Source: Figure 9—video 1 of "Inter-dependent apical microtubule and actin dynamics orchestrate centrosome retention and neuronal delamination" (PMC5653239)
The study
The authors image living slices of chick embryo neural tube to ask how microtubules, actin and the centrosome behave when newborn neurons detach from the apical surface. To disrupt centrosomes, they use green light with KillerRed, a phototoxic red protein, fused to the centrosome-targeting PACT domain.

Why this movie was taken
It is the control for that method. Cells carry PACT-TagRFP (red) instead of PACT-KillerRed, plus PACT-YFP (green); both label the centrosome, so overlap looks yellow. The slice gets the same green-light regime (15 min of irradiation in total in these experiments). The first time point precedes the regime. Frames are maximum intensity projections of deconvolved images, stated as every 5 min; the printed clock runs from 0.0 to 49.5 min. There appear to be two stacked panels, merge above and red channel alone below; the paper does not state this layout. No scale bar is visible in the frames shown.

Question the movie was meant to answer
What happens over time to each of the two centrosome labels under this light regime when KillerRed is absent?

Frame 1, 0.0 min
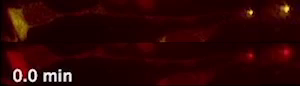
These are neuroepithelial cells of the chick neural tube, each stretched between the basal and apical surfaces. Their centrosomes normally sit in the apical endfoot, where they anchor the primary cilium and organise microtubules. When a newborn neuron delaminates, it withdraws this apical attachment, so the study needs a way to damage the centrosome selectively. PACT, the centrosome-targeting domain of pericentrin-family proteins, carries both fluorophores to the pericentriolar material. Under green light, KillerRed would generate reactive oxygen there; TagRFP absorbs similar light but is much less phototoxic. This control therefore asks whether illumination and bleaching alone strip the PACT labels from the centrosome.

Before the light regime, two compact spots carry both PACT-YFP and PACT-TagRFP at the same positions, so both fusions are already concentrated at what are evidently centrosomes. A thin process reaches from a cell body toward the nearer spot, which fits a centrosome at an apical endfoot, so the apical surface is probably on that side. Weaker TagRFP signal fills somata and processes, most likely unbound PACT fusion in the cytoplasm. At the opposite end, a broad wedge abuts the basal side of that cell body and holds both labels diffusely. Its place makes a heavily labelled basal endfoot likely, although a neighbouring overexpressing cell or a dying fragment is possible; it should not be read as a centrosome.

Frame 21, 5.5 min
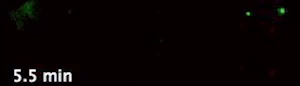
The centrosomes keep compact PACT-YFP while nearly all PACT-TagRFP fluorescence disappears, most likely because green light has bleached TagRFP rather than removed PACT. Both apical-side centrosomes persist as YFP foci at about the same separation, with no TagRFP spot on top of either. TagRFP also disappears from somata, processes and the broad wedge. A protein leaving the centrosome would not darken the cytoplasm as well, so this pattern fits chromophore destruction. The bleached fusion is probably still bound but dark; YFP absorbs this light more weakly and so still reports PACT. The foci's integrated YFP signal nevertheless falls by roughly a third, partly through loss of the surrounding haze, so YFP bleaching, a depth change or some PACT loss is possible.

Two faint red points remain beside the YFP foci, the brighter next to the larger focus, at about a tenth to a fifth of the earlier TagRFP peaks. Both lie off their foci to the same side and with similar spacing, so they may be residual TagRFP at these centrosomes, displaced by movement or misalignment between channels; unrelated autofluorescence is also possible. Retained YFP does not test microtubule nucleation. The wedge's YFP is fainter and ragged, from partial bleaching, movement or deterioration; these frames cannot distinguish them.

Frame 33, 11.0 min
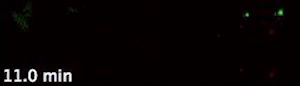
The centrosomes still hold their PACT-YFP after a second interval of the regime, so continued illumination without KillerRed has not dispersed this pericentriolar pool. Both apical-side foci remain compact and similarly bright, about a tenth below the previous time point. They have shifted slightly in the same direction with little change in spacing, which fits slice drift better than either centrosome moving within its cell. A small YFP satellite now stands out on the basal side of the larger focus; a second centriole or nearby pericentriolar material could produce it.

No PACT-TagRFP spot returns on either focus. Because the cytoplasmic pool was bleached too, cells had little fluorescent fusion to exchange in, and newly made TagRFP probably needs longer to mature. This says nothing firm about PACT turnover.

The two faint red points persist beside the foci, again paired like them, and look somewhat brighter. Residual centrosomal TagRFP displaced between channels, brought into better focus, could explain this; autofluorescent material close by could too. The wedge loses more than half of its YFP signal and looks more broken up, still for an unresolved reason.

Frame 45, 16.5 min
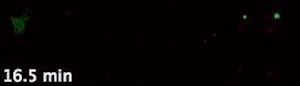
The centrosomes still hold compact PACT-YFP, so repeated light exposure without KillerRed has not visibly dispersed their pericentriolar pool. Both foci remain distinct but dim, the smaller by about 30% and the larger by about 15%, which YFP bleaching, a change of depth or some PACT loss could explain. Neither has regained a TagRFP spot on top of it, which fits a lasting loss of fluorescence from protein that is probably still bound. Whether the full 15 min of irradiation has now been delivered cannot be read from the clock.

The foci, the two faint red points and the wedge all shift sideways in the same direction, so much of this is probably slice drift. The foci and wedge also move along the other axis while the red points barely do, and the foci draw slightly closer together. Local tissue deformation or small endfoot movements could add to the drift, but this is not evidence of delamination. The unequal step also means the red points cannot yet be assigned firmly to these centrosomes.

The wedge's YFP is more coherent and nearly twice as strong as at 11.0 min. Bleaching cannot increase a signal, so movement or a change in focal depth must explain part of its fluctuation.

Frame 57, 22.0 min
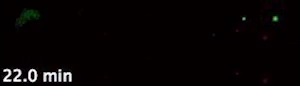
The centrosomes keep compact PACT-YFP at 22.0 min, with no change in integrated brightness over this interval, and neither has regained a TagRFP spot on top of its YFP. The pericentriolar PACT pool therefore persists while most TagRFP stays dark, which continues to fit bleaching without visible loss of the scaffold.

The two red points move in the same direction as the YFP foci but further, and in both pairs the member nearer the presumed apical side moves more. The points also brighten. This pattern is compatible with residual TagRFP at the same two centrosomes, imaged with a changing offset between channels. It does not prove it, since separate structures in the same deforming tissue could move likewise.

The wedge moves the opposite way to the foci and changes from a tapered shape to a bent band, still filled diffusely with YFP. Its total YFP is nearly unchanged, so it has reshaped more than it has faded. A motile basal endfoot or other cell process could do this, as could a blebbing, dying cell or a change of focal depth, and nothing here shows that the light caused it.

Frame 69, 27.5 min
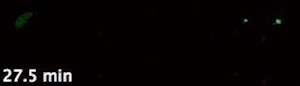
The centrosomes still hold their PACT-YFP at 27.5 min, with both foci compact and nearly as bright as before, so the pericentriolar PACT pool outlasts the main loss of TagRFP fluorescence by more than 20 min. Neither focus regains a TagRFP spot on top of it, which still fits bleached fusion remaining in place. The larger focus again has a faint extension on its basal side, like the satellite at 11.0 min; this could be a second centriole or nearby pericentriolar material coming into view, but it is too weak to count as fragmentation.

Both centrosomes shift together, slightly toward the presumed apical side, so neither is withdrawing. The two red points move slightly the other way along that axis but with the foci along the other. Over the period since 5.5 min, the points and foci have nevertheless moved a similar net distance, with the apical member of each pair moving further. Their identity stays open, and the point beside the smaller focus dims.

The wedge loses its bend and becomes a compact, tapered body again, with less YFP. That reversal fits a fluctuating basal endfoot or other protrusion, a cell fragment or a change of focal depth, and it does not separate them.

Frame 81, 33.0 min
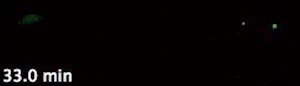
The centrosomes still concentrate PACT-YFP at 33.0 min, and neither regains a TagRFP spot on top of its focus, so the pericentriolar pool persists while most of the red label stays dark. Both foci look a little smaller and lose about a quarter of their integrated YFP, slightly more in the one farther from the presumed apical side. Some YFP bleaching or a slight change of focal depth could explain this as well as a real loss of PACT. The faint extension on the larger focus is gone, so it gives no support for fragmentation or a separating centriole.

Both centrosomes shift back from the presumed apical side, reversing the previous move, and also sideways. This shared, reversible movement fits tissue motion better than withdrawal of an endfoot. The wedge moves the opposite way and flattens, so it is moving or deforming separately.

The red point beside the smaller focus persists at about its previous brightness. Its partner is no longer seen; it already lay near the edge of the imaged strip, and the tissue has moved further that way, so it may have left view and not bleached.

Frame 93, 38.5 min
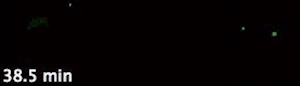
The centrosomes still hold compact PACT-YFP at 38.5 min, and neither has regained a detectable PACT-TagRFP spot, so the pericentriolar PACT pool outlasts most of the red fluorescence by more than half an hour. Both foci stay distinct, with no clear further shrinkage and only a slight further loss of brightness.

A third compact YFP focus now lies near the wedge, at the edge of the imaged strip. The two established centrosomes and the wedge all shift away from that edge, so tissue motion probably carried an existing centrosome into view; a change of depth could do the same, and new assembly is unlikely. It too lacks a matching TagRFP spot, but its earlier TagRFP content is unknown. The two original foci move unequally yet keep nearly the same spacing, consistent with slight tissue rotation or deformation.

The wedge's YFP is dimmer and ragged again, continuing its fluctuation. The remaining red point can no longer be made out. The tissue has moved toward the opposite edge of the strip, close to where that point lay, so bleaching, a change of depth and passage out of view are all possible.

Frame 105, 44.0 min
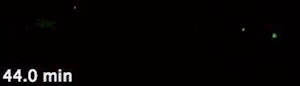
The centrosomes still hold compact PACT-YFP at 44.0 min, and none shows a matching PACT-TagRFP spot in the merge. PACT-YFP therefore remains concentrated there while TagRFP stays dark, as expected if the red label was bleached and not shed. The two apical-side foci barely move and keep their spacing, so neither centrosome is withdrawing from the presumed apical surface.

The third focus persists in a second frame, which supports a real centrosome over a passing fluctuation. It looks smaller and dimmer, probably through a change of depth or some YFP bleaching, although PACT loss cannot be excluded in one interval. It and the wedge both shift toward the presumed apical side, the wedge further, while the apical-side foci hold that position. Rigid slice drift cannot explain this; local tissue deformation or independent cell movement could. The wedge's YFP is fainter still, and its identity remains unresolved.

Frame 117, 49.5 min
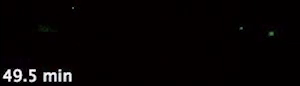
The centrosomes still hold compact PACT-YFP at 49.5 min, the last time point, and none has a detectable PACT-TagRFP spot. Across the movie, most TagRFP fluorescence went dark within the first interval and never visibly returned on the YFP foci, while PACT-YFP stayed concentrated at both original centrosomes. Their displayed YFP signal has nevertheless fallen by about 70–80% in total, or about 60% since 5.5 min. The light regime therefore bleaches TagRFP without visibly dispersing the foci, but gradual YFP bleaching, a depth change and partial PACT loss cannot be separated. If PACT-YFP foci disappeared quickly under the same light with KillerRed, phototoxicity would be the likely cause. This control covers few centrosomes and does not test their microtubule or ciliary function.

Over this interval both apical-side foci are only slightly dimmer. They and the third focus all shift slightly away from the presumed apical side. This shared movement fits tissue drift better than endfoot withdrawal, and the pair's small loss of spacing suggests local deformation. The wedge flattens and moves sideways by more than its neighbours; its identity is still unresolved.

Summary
Neuroepithelial cells normally keep their centrosome in the apical endfoot, where it anchors the cilium and organises microtubules. PACT carries both fluorophores to its pericentriolar material. At 0.0 min, two centrosomes concentrate PACT-YFP and PACT-TagRFP, and TagRFP also fills nearby cytoplasm. By 5.5 min nearly all TagRFP fluorescence has gone from both centrosomes and cytoplasm, which fits bleaching better than release of PACT. Bleached fusion protein probably stays bound, although dark protein cannot be seen.

PACT-YFP remains compact at both centrosomes to 49.5 min. Its displayed brightness nevertheless falls by about a third in the first interval and by 70–80% in all, with further clear steps at 16.5 and 33.0 min. YFP bleaching, depth change or some PACT loss could contribute. A third compact focus is present from 38.5 min; it enters at the edge of the strip as the tissue moves away from that edge, so it is probably an existing centrosome carried into view. No centrosome visibly withdraws as in delamination.

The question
Without KillerRed, PACT-TagRFP nearly disappears from the centrosomes within the first interval and no spot returns on the YFP foci, while PACT-YFP dims but remains at both original centrosomes. Comparing 0.0 with 5.5 min shows the loss of TagRFP; 11.0, 27.5, 38.5 and 49.5 min show YFP persisting. The movie answers the question clearly for these qualitative outcomes, and supports the view that illumination and TagRFP bleaching do not by themselves disperse all PACT. It answers only partly how much PACT remains, because YFP dims and few centrosomes are followed. In the study's longer TagRFP control, red signal becomes evident again at a process tip only about five hours after irradiation, so no return within 50 min is unsurprising. The movie does not test microtubule nucleation, ciliary function or cell health.

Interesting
1. The two original centrosomes draw closer by roughly a seventh over the movie, and the line joining them turns by about 15 degrees. Neighbouring endfeet may converge as the tissue deforms, or their relative depths may change. Confidence is low to moderate. A membrane marker and three-dimensional tracking would separate these.

2. Two weak red points from 5.5 to 27.5 min mirror the paired foci in spacing, relative brightness and net drift. Residual centrosomal TagRFP, displaced by misalignment or motion between channels, is the likelier reading. Against it, the labels coincide at 0.0 min, the offset changes, single steps do not match, and another weak red speck lacks a YFP partner, so autofluorescence remains possible. One point probably leaves the strip by 33.0 min, so their disappearance does not measure bleaching. Confidence is low to moderate. Multicolour beads and unlabelled slices would test this.

3. The diffuse YFP wedge beside the basal side of a cell body reshapes, fades strongly though not steadily, and shifts toward the two centrosomes. It is probably a basal endfoot, but a retracting process or a dying fragment is possible. Membrane, nuclear and death markers, with unilluminated slices, would help.

